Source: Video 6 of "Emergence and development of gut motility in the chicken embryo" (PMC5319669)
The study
The authors dissect the lower digestive tract from chicken embryos of embryonic days 5 to 9 (E5 to E9), film it outside the embryo, and describe gut wall movement by region and stage. They also test what such movement depends on.

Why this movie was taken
It is the E9 example, the oldest stage in the descriptive series of untreated guts. One isolated gut, with the mesentery removed so that it could be straightened, is shown in a single panel. Guts of this age lay on a porous membrane in contact with culture medium (DMEM) below and air above, at 37.5°C, and were warmed for 30 min before recording. Greyscale stereomicroscope time-lapse; no fluorescent marker or drug. The matching figure labels hindgut, ileum, umbilicus, jejunum and caecal appendix, but these names are not printed in the movie. Frames are 4 s apart, with a printed clock from 00:00 to 24:56 min:sec. Scale bar 1000 µm.

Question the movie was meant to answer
Does the gut wall move at E9, and if so, where, in what directions and with what pattern over time in each region?

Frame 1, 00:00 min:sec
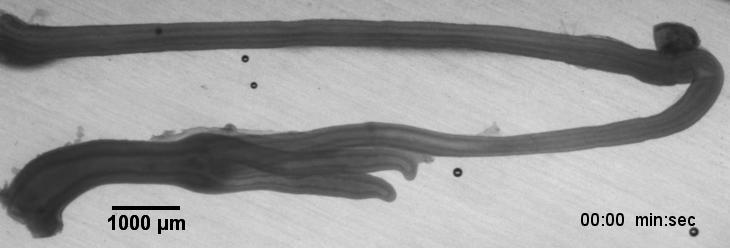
The system is a nine-day chick embryo's lower digestive tract, cut free of its mesentery and kept alive in warm medium. The jejunum forms one limb and meets the ileum at the umbilical bend, where a dark stump, probably the yolk stalk remnant, is attached. The ileum runs back alongside two blind-ended caeca to the wider hindgut.

From other work, the wall at this age is an epithelial tube in mesenchyme, with a young ring of circular smooth muscle; the longitudinal layer comes later. Neural crest cells have just colonised the gut, but nerves are not thought to drive movement yet. Contraction is probably myogenic: calcium enters a muscle cell, engages actin and myosin, and spreads to neighbours through gap junctions, so a ring of narrowing can travel. The movie asks whether each region does this, in which direction and how often.

The gut looks intact, with smooth outlines and lengthwise stripes that fit wall layers and perhaps the epithelial ridges of this stage. No segment is pinched by a deep ring. Shallow undulations near the bend could be weak contractions or fixed shape, and one frame cannot separate them or show whether the muscle is at rest.

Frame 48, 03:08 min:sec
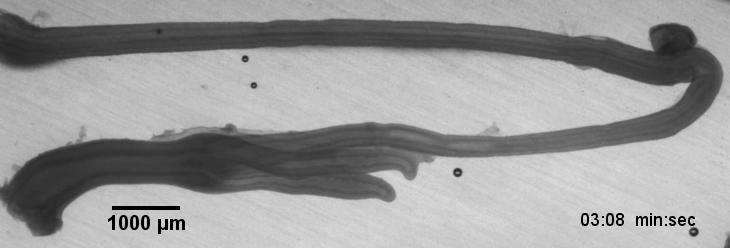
The circular muscle is already sending out travelling rings in every region, each narrowing the tube only slightly. In the jejunum, two rings that start about 2.5 mm apart near 00:40 run toward each other at roughly 18 µm/s and vanish where they meet, near 01:56. Waves therefore run both orally and anally. Mutual cancellation fits an excitable muscle sheet in which wall that has just contracted is briefly refractory.

In the ileum, rings from the umbilical bend run anally while others come orally from beside the caeca. They meet about 0.6 mm upstream of the caecal tips, near 01:52 and again near 03:04. The pale core between them shortens, brightens and bulges, then collapses as they meet. This is probably fluid herded into a shrinking pocket; wall stretch may add to the brightness.

The hindgut contracts too: shallow rings start midway along it near 01:04 and 02:12 and spread toward both ends. A ring also runs down the larger caecum from near its tip to its base between about 01:52 and 02:28. The stump moves only about 45 µm toward the jejunum, by wall tension or settling.

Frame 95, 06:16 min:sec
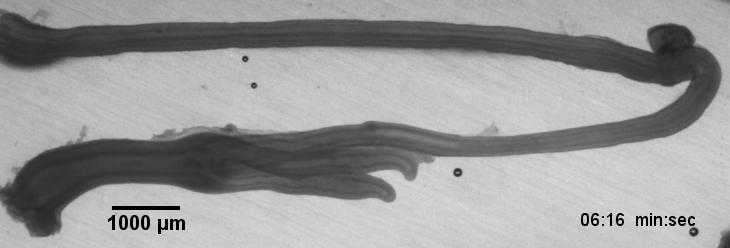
The circular muscle keeps firing travelling rings about once a minute, so the earlier movement was not a single settling event. In the mid-jejunum, one ring starts near 04:44 and another about 2.4 mm farther orally near 05:16; they approach and cancel near 05:48. The steps that shift along this wall are therefore waves passing in both directions.

Beside the caecal tips, opposing ileal rings meet near 03:48, 04:56 and 05:52. The pale core is short and bright just before each meeting, as at 03:40 and 04:40, and longer and dimmer in between. When the first pair meets, the core there darkens within about 8 s while a millimetre of ileum upstream brightens slightly. That is faster than any ring travels, so fluid probably escapes back through the relaxed lumen. This favours displaced fluid over wall thinning alone.

The hindgut sends shallow rings from its middle toward both ends near 03:40, 04:36 and 05:24. The larger caecum contracts near 03:48 and 04:52, and the smaller one at a similar pace. Each region keeps its own timing, so no single pacemaker appears to drive them all.

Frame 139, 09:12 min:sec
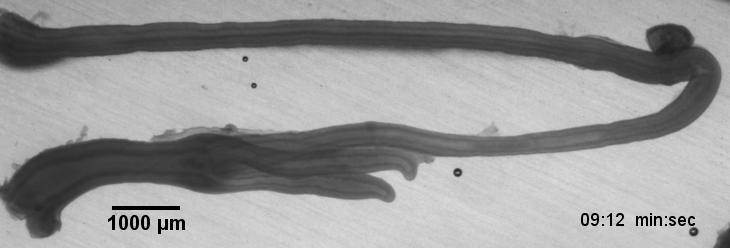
The ileum's circular muscle gains a new starting point for its waves, about 1 mm upstream of the caecal tips. Near 06:44, and again near 08:08, a ring arises there and splits, one half running anally and the other orally. Instead of one meeting zone the ileum now has at least two, so pale pockets form farther toward the bend as well as beside the caeca. Opposing rings close on the caecal-end pocket near 07:08 and 09:00, on an upstream pocket near 07:24, and on two upstream pockets near 08:32. The two patches at 09:12 lie between the next converging rings. Fluid is therefore probably gathered toward each meeting point and released, rather than carried steadily in one direction.

The scallops along the jejunum at 09:12 are rings from several origins crossing the wall together.

The hindgut contracts near 06:28, 07:52 and 09:08, mostly from its middle outward. Its anal end also twitches into a narrower, rounder knob near 06:44, 07:36 and 09:04, closing within seconds and widening more slowly, as muscle would and a curling cut edge would not. The larger caecum sends a ring from base to tip between about 07:20 and 08:08.

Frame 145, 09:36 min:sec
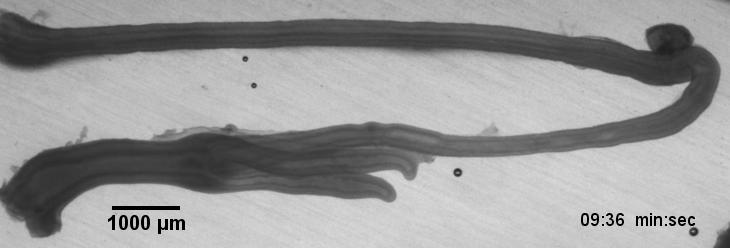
The jejunum's circular muscle starts a contraction about a millimetre from the cut end and sends it both ways. Near 09:12 the wall narrows there, and a step between narrower and wider tube then advances toward the umbilical bend at roughly 17 µm/s. A second step on the opposite edge moves toward the cut end at about 20 µm/s. A further ring, farther along, is meanwhile running orally toward the first. By 09:36 the wide segment trapped between these two has shrunk away and the wall is smooth, so the waves have met and cancelled. So slow an advance fits excitation passing from muscle cell to muscle cell, with a brief refractory period behind each front, though the movie cannot show the signal itself.

In the ileum, the two pale patches shrink to compact spots by 09:20 and nearly vanish by 09:32, as each is closed by a pair of approaching rings. A new spot nearer the bend follows at 09:36. A pocket's last stage therefore lasts seconds, while waves return about once a minute.

A hindgut ring that began midway along it near 09:08 reaches its anal part by about 09:32, and the larger caecum contracts at much the same time.

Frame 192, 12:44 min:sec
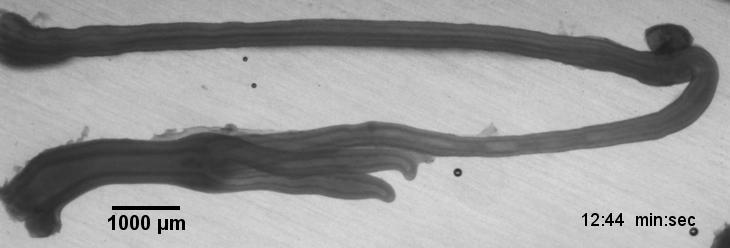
The circular muscle keeps cycling with no sign of tiring after more than twelve minutes, so rhythm and excitation must arise within the isolated gut, without input from brain or spinal cord. In the oral third of the jejunum, a ring starts near 10:24 and spreads both ways. The several scallops at 10:40, 11:40 and 12:44 are rings from different origins on the wall at once, and the smoother moments follow their collisions.

In the ileum, opposing rings meet beside the caecal tips near 09:56, 10:56 and 12:24, and another pair meets well upstream near 12:04. The pale core brightens before each meeting and fades after it, again fitting fluid herded between rings. Rings narrow the ileum by less than a tenth of its outer width, yet the pale lumen nearly disappears where they pass, so they squeeze the cavity far more than the outline suggests.

The hindgut contracts from its middle outward near 09:48, 10:36 and 12:00. In the larger caecum, rings now run from base to tip, reaching the tip region near 10:48 and 12:04, so the caecal waves do not have one fixed direction.

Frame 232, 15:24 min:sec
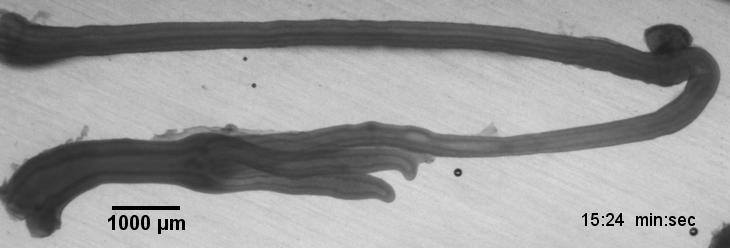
The ileum's circular muscle keeps dividing the lumen into short-lived pockets, and one now closes just downstream of the umbilical bend. At 13:36 a compact pale spot sits where the wall bulges slightly, just as two opposing rings converge on it. The pairing fits trapped fluid distending the relaxed wall between them, though stretched wall would also thin and pass more light.

By 14:04 two patches lie farther toward the caeca, and two small pockets close together near 14:52. The long pale stretch beside the caecal tips at 15:24 is the next reach of relaxed ileum between approaching rings. These are separate pockets set by where waves start and collide, so the shift toward the caeca does not show net transport.

Beside the stump, successive jejunal rings arrive from upstream, so the bulge is smooth at 14:32, steps abruptly at 14:56 and is smoother again by 15:24.

Hindgut rings are not always centred: one starts near the anal end around 13:24 and sweeps orally, nearing the caecal junction by about 14:08. Another starts midway near 15:00 and runs both ways. The larger caecum carries base-to-tip rings that reach its tip near 13:20 and 14:20.

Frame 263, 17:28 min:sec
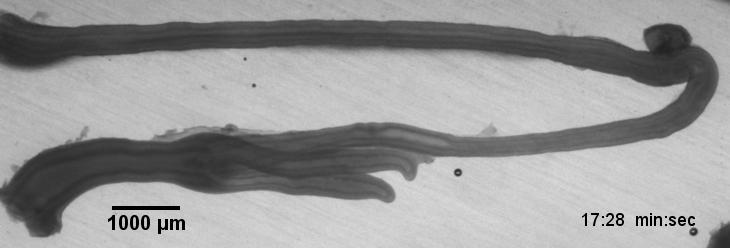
The small intestine's circular muscle now starts waves repeatedly from the same places. In the mid-jejunum one site fires near 15:44, 16:32 and 17:24, about every 50 seconds, each time sending rings both orally and anally. Another lies roughly a millimetre upstream of the stump, so rings cross the wall beside the stump in turn and its step moves nearer and farther. Repeated firing need not mean specialised pacemaker cells: in a published simulation (PMC9465477), the site that fired first is also the first to recover.

In the ileum, two compact pale spots about 0.4 mm apart sit well upstream of the caeca at 16:04, at the instant opposing rings close on them. The caecal-end patch brightens by 16:24 and fades by 16:48 as its own pair of rings meets. By 17:28 fluid fills the stretch beside the caeca again. To-and-fro movement between collision points explains this at least as well as steady anal transport.

The hindgut fires from its middle near 15:52, 16:36 and 17:16, each ring spreading toward both ends. The larger caecum contracts from base and tip toward a meeting point near 17:00, and the smaller caecum also cycles.

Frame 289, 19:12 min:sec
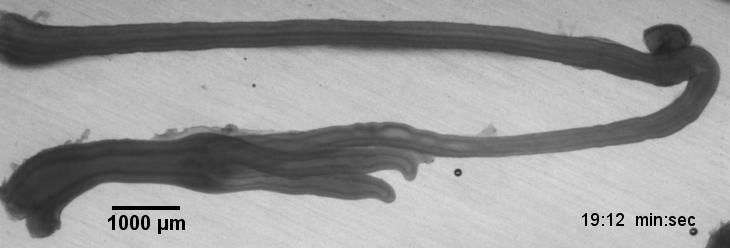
The hindgut's circular muscle shows its travelling rings clearly. One starts midway near 17:24 and splits; its anal half runs at roughly 20 µm/s and makes the dip in the curved outer wall near 18:04, with the inner stripes bending alongside. A second ring follows it anally and accounts for the notch at 18:36, and a third starts nearer the caecal junction near 18:48. Each narrows the thick tube by only about a twentieth. The anal end, broad at 17:28, twitches into a narrower knob near 18:00 and again by 19:12. Because it widens between, this is reversible contraction rather than permanent curling.

The ileum keeps forming pockets. Opposing rings close a caecal-end pocket near 18:04 and small upstream ones near 18:24 and 19:00. By 19:12 the long pale stretch beside the caeca has become a compact patch where the wall bulges, again fitting fluid trapped between converging rings.

The jejunum beside the stump keeps reshaping as rings reach it. In the larger caecum, rings from the base and from near the tip meet near 18:24; the smaller caecum contracts at about the same time. The caeca are therefore active, though their outlines move less than those of the ileum.

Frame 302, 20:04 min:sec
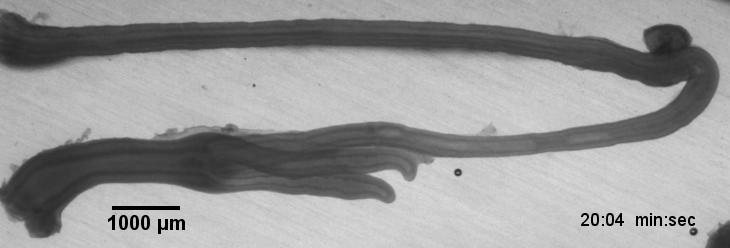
The jejunum's circular muscle forms a distinct ring of contraction just upstream of the stump. The wall there tapers smoothly until about 19:36, but by 19:48 its two opposite edges indent together, leaving a narrow stretch against the rounded bulge, and this persists to 20:04. Paired indentation argues for a squeezing ring rather than bending. Two rings contribute. One starts nearly a millimetre upstream of the stump near 19:24 and splits; its anal half creeps toward the stump at about 10 µm/s. A second arises close to the stump near 19:44 and stays almost in place until the first reaches it. That meeting keeps the narrowing at one site.

The ileum just past the bend alternates between angular and smooth outlines as rings start on the bend and leave it. A given stretch stays narrowed for roughly 10 to 20 seconds, but rings return only about once a minute.

The compact pocket beside the caeca shrinks by 19:20 and is nearly gone by 19:28, as opposing rings meet on it. By 20:04 pale patches appear well upstream, again favouring local refilling.

A hindgut ring starts midway near 19:20 and reaches the anal part by about 20:00, and both caeca contract during this minute.

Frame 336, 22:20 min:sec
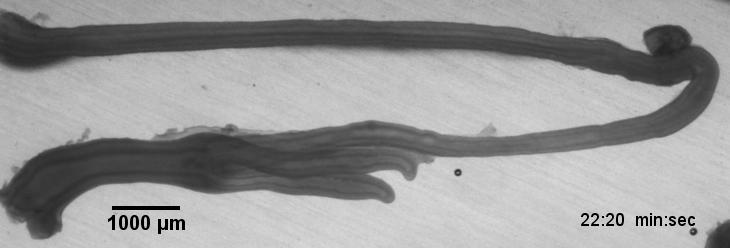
The hindgut's circular muscle now sends one long wave toward its anal end. A ring appears near the caecal junction around 20:10 and travels anally at about 18 µm/s until about 21:08. It makes the shallow hollow in the outer curve at 20:28 and the unevenness at 20:48, with the inner stripes bending alongside. Near 21:44 much of the hindgut narrows almost together, and by 21:56 the curve is fuller and rounder. Other hindgut waves began midway, so origin and direction are not fixed.

The ileum repeats its pocket cycle. Opposing rings close a compact upstream pocket near 20:32. Beside the caecal tips, a long bright stretch at 21:12 is compressed into a compact patch in a bulging wall by 21:36 and is largely gone by 21:56, after the rings meet. An upstream pocket closes near 21:32. Two collision zones emptying independently fit local gathering and release of fluid, without showing net transport.

The jejunum beside the stump keeps reshaping, smoother at 20:48 and stepped again at 22:20. The larger caecum carries a ring from base toward tip, reaching its outer part near 21:32, and the smaller caecum contracts near 21:16 and 22:00. After twenty-two minutes no region shows obvious fatigue.

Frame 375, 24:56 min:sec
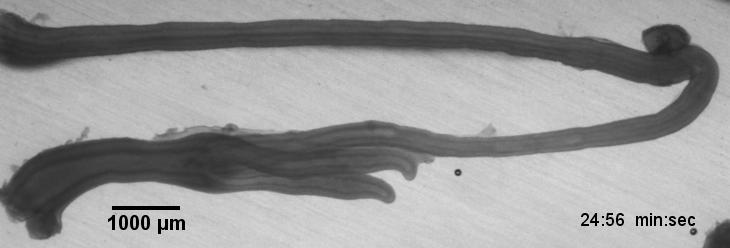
Every region's circular muscle is still cycling at the end of the recording, so the isolated gut sustains rhythmic activity for nearly 25 minutes without brain or spinal input. Beside the stump, the jejunum is stepped at 22:20, tapers smoothly at 22:48, is stepped again from 23:36 to 24:32, then smooths by 24:56. The shallow scallops on its far limb at 24:04 and 24:32 are rings from several origins running both ways.

The ileum fills at two sites at 22:48, beside the caeca and well upstream, and opposing rings close both pockets near 23:10. Upstream pockets close again near 23:48 and 24:36, a caecal-end pocket near 24:00, and the caecal-end patch returns by 24:56. The pockets follow where waves collide, which suits mixing better than net transport.

The hindgut contracts near 22:28 and 23:00, and near 24:44 two of its rings run toward each other and meet. In the larger caecum, rings from base and tip meet near 23:08 and 24:40, while the smaller caecum contracts near 22:24, 23:28 and 24:32.

Two-way spread and cancellation fit waves passing through muscle alone, but this untreated recording cannot by itself exclude a contribution from the gut's own neurons.

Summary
The E9 lower gut behaves as an excitable muscular tube that generates its own rhythm. Throughout the recording, circular smooth muscle in the jejunum, ileum, hindgut and both caeca produces shallow rings that start at scattered sites, usually spread both orally and anally, and vanish when two meet. Such spread and cancellation fit calcium-driven excitation passing between coupled muscle cells, each briefly refractory after contracting. In the ileum, pale patches form between approaching rings, shorten, brighten and bulge, then collapse as the rings meet (01:52, 07:24, 13:36, 19:28, 21:48). They are probably trapped fluid: when rings meet near 03:48, ileum upstream brightens within seconds, faster than a ring travels. Wall stretch may contribute. Rings narrow the outer wall by only about 4 to 10%, yet the ileal lumen nearly disappears beneath them. The hindgut's anal end also twitches abruptly and recovers, about once a minute. No region shows obvious fatigue by 24:56. Opposing waves suit mixing or wall stretching better than emptying.

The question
The movie answers this clearly. All regions move, about once every 50 s in the jejunum, 65 s in the ileum, 50 to 60 s in the hindgut and 70 to 85 s in the caeca. Waves travel in both directions. Followed over short stretches, they run nearly equally each way in the jejunum and hindgut and mostly anally in the ileum between the bend and the caeca. Typical speeds are about 18 µm/s in the jejunum, 15 in the ileum and 22 in the hindgut. Published E9 small-intestine values run from 0.7 to 1.6 mm/min, about 12 to 27 µm/s, and two-way waves dominate the small intestine from E8 to E12 (PMC8874353). Origins shift with time but can repeat, as in the mid-jejunum from 15:44 to 17:24. Longitudinal contraction was not established. This recording alone cannot exclude a nervous contribution, but a later recording of the same gut keeps a similar jejunal rhythm in tetrodotoxin, which blocks nerve impulses, so a muscle origin is likely.

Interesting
1. The ileum beside the caecal tips repeatedly brightens and bulges (01:48, 15:24, 19:12, 21:36). It lies where waves from the bend meet waves coming orally from beside the caeca, so colliding waves probably gather fluid there. I am confident of the convergence, less so of net fluid movement. Luminal dye or beads would separate fluid from wall thinning.

2. The caeca run their own waves, slower than the neighbouring ileum's. In the larger caecum, direction changes from tip-to-base (near 02:00) to base-to-tip (by 07:20), and later waves from both ends meet. I am confident of the activity, less so of independence. At E12, caeca cut off from the main gut keep their waves (PMC8874353); doing this at E9 with calcium imaging would test it here.

3. The stump moves about 135 µm toward the jejunum, nearly two-thirds of it by 09:12, with almost no back-and-forth movement as rings pass. This could be a slow change in muscle tone or passive settling after straightening, and I am unsure which. Filming in calcium-free medium, and again after washout, would distinguish them.

